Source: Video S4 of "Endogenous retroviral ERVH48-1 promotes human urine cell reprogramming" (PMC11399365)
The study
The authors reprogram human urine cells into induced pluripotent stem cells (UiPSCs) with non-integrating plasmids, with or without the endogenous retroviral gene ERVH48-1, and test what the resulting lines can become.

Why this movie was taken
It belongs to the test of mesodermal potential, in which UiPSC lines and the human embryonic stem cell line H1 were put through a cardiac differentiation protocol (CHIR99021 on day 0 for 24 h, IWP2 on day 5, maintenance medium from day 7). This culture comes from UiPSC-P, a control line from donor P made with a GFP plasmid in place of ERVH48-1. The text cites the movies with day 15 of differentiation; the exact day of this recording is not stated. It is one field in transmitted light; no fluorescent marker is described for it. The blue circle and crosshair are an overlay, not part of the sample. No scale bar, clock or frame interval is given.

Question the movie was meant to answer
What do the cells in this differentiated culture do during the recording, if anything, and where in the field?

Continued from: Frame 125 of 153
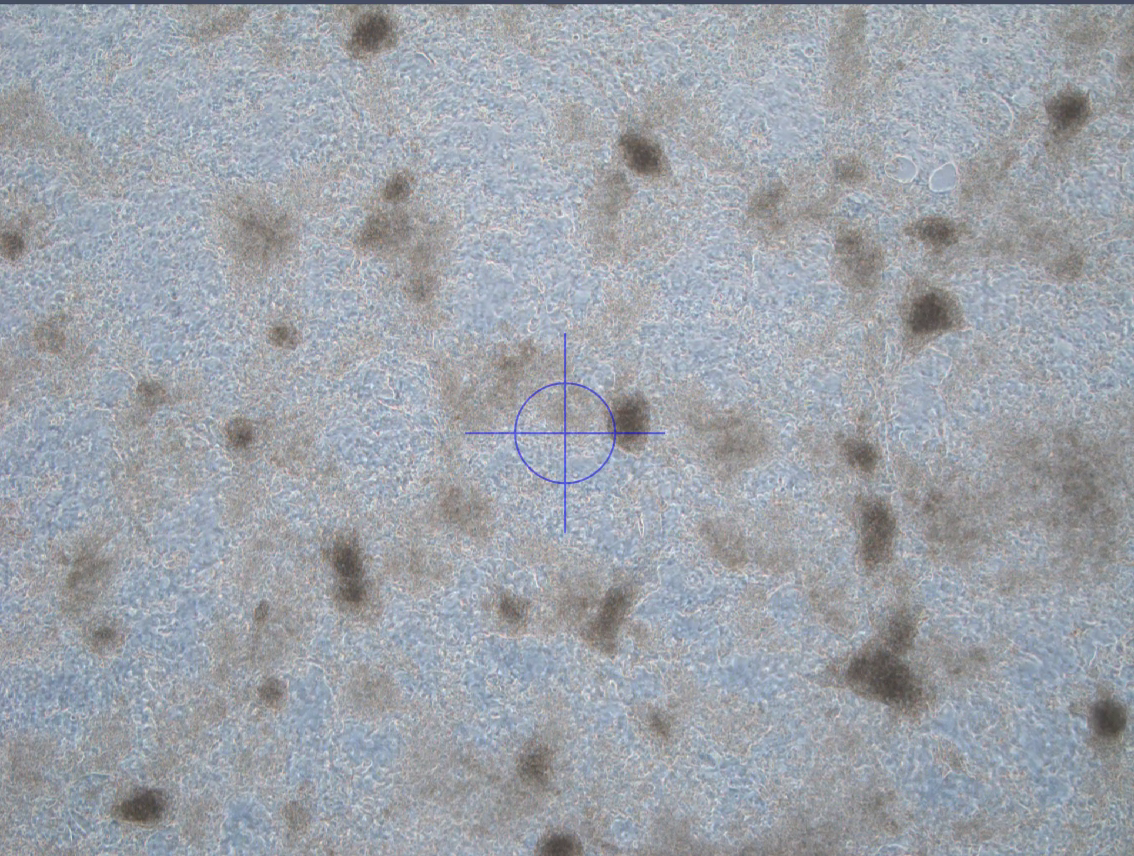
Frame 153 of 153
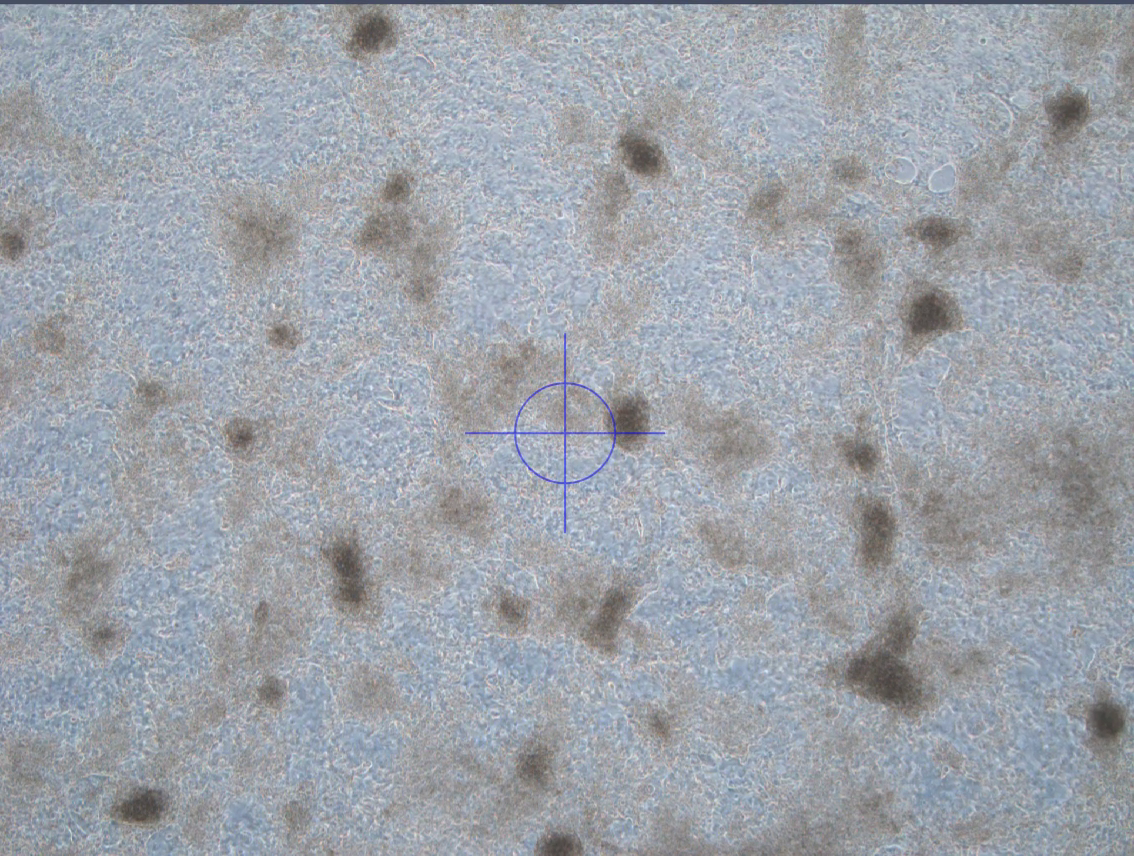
The sheet completes another beat and is in the middle of a further one when the recording ends. The mound at the margin is displaced at about frames 132 to 140, returns, and is displaced again from frame 150. The diffuse thick tissue leads it on both occasions. At frame 153 the tissue has nearly the same shape as at frame 10, so it is shortly past the height of the pull; the full relaxation of this last beat is not captured.

The culture has thus kept one rhythm, with successive pulls 17 to 19 frames apart, reversible movement across the field and no lasting remodelling. This is the behaviour of a coupled, spontaneously active muscle layer, so the control line has very probably formed beating cardiomyocytes without ERVH48-1. The absence of a marker or calcium signal leaves their proportion and exact location unknown, and the missing frame interval leaves the true rate unknown.

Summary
The culture beats as a mechanically linked sheet, probably driven by coupled cardiomyocytes. Tissue across the field shifts and returns every 17 to 19 frames, about 18 on average. The mound at the right margin is displaced at about frames 7–15, 24–32, 42–50, 60–68, 78–86, 96–104, 114–121, 132–140 and from 150 to the end. That makes eight complete pulls and a ninth not fully relaxed.

In each beat the half of the sheet that holds the forked mass moves first, and the opposite half follows about two frames later. The diffuse thick tissue beside the right-hand mounds moves furthest, by about a seventh of a compact mound's width, toward the forked mass. The linked compact mounds move much less. The sheet then recoils to the same shape: frames 1, 36 and 125 nearly coincide.

In such cells, pacemaker firing admits calcium, sarcomeres shorten, and gap junctions spread excitation. Calcium removal then lets the matrix recoil. No lasting remodelling occurred.

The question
The cells contract rhythmically, and the movement reaches almost the whole field. It is strongest in the diffuse thick tissue on the right, clear in the mound at the margin and in thick tissue on the left, and weakest in several compact mounds. Stage drift would move every region equally and at once, but here distance, direction and timing differ. The overlay stays still only because it belongs to the image, so it is no evidence either way. Return to the same shapes argues against migration.

The movie answers the question well for beating, and the authors label it as beating cardiomyocytes. The H1 movie, taken as a comparison, also moves rhythmically but every 20 to 21 frames, so the rhythm here is not a fixed effect of the recording. The movie does not separate active from passively pulled regions, prove cardiac identity, or give a true rate. At 25–30 frames per second (assumed), the rate would be roughly 84–101 per minute. In other work, cells from a 2D protocol using IWP2 began beating at day 8 [PMC5485997], so beating by day 15 would be expected.

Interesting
1. The rhythm is nearly regular: measured at the margin mound, intervals vary by no more than about a frame. This could mean one dominant pacemaker group; confidence is moderate, because about a third of the frames almost repeat the one before, which limits timing. Calcium imaging at a known high frame rate, with a gap-junction blocker, would test it.

2. The lag between the two halves recurs in every beat examined. It could reflect slow conduction, or regions that contract at different delays after excitation, as reported in other iPSC-derived cardiac sheets [PMC7511828]. Confidence is low, since movement does not report excitation and the scale is unknown. Voltage mapping alongside displacement mapping would distinguish them.

3. The sheet advances in two steps with a pause, then returns with little pause. Two contractile groups may fire a few frames apart, or the pause may be true rest with the sheet pulled first one way and then the other. Confidence is low, because contraction and relaxation cannot be assigned from movement alone. Simultaneous calcium and motion recording, with and without a myosin inhibitor, then cardiac troponin T staining of the same field, would test this and show whether the compact mounds are passive cargo.

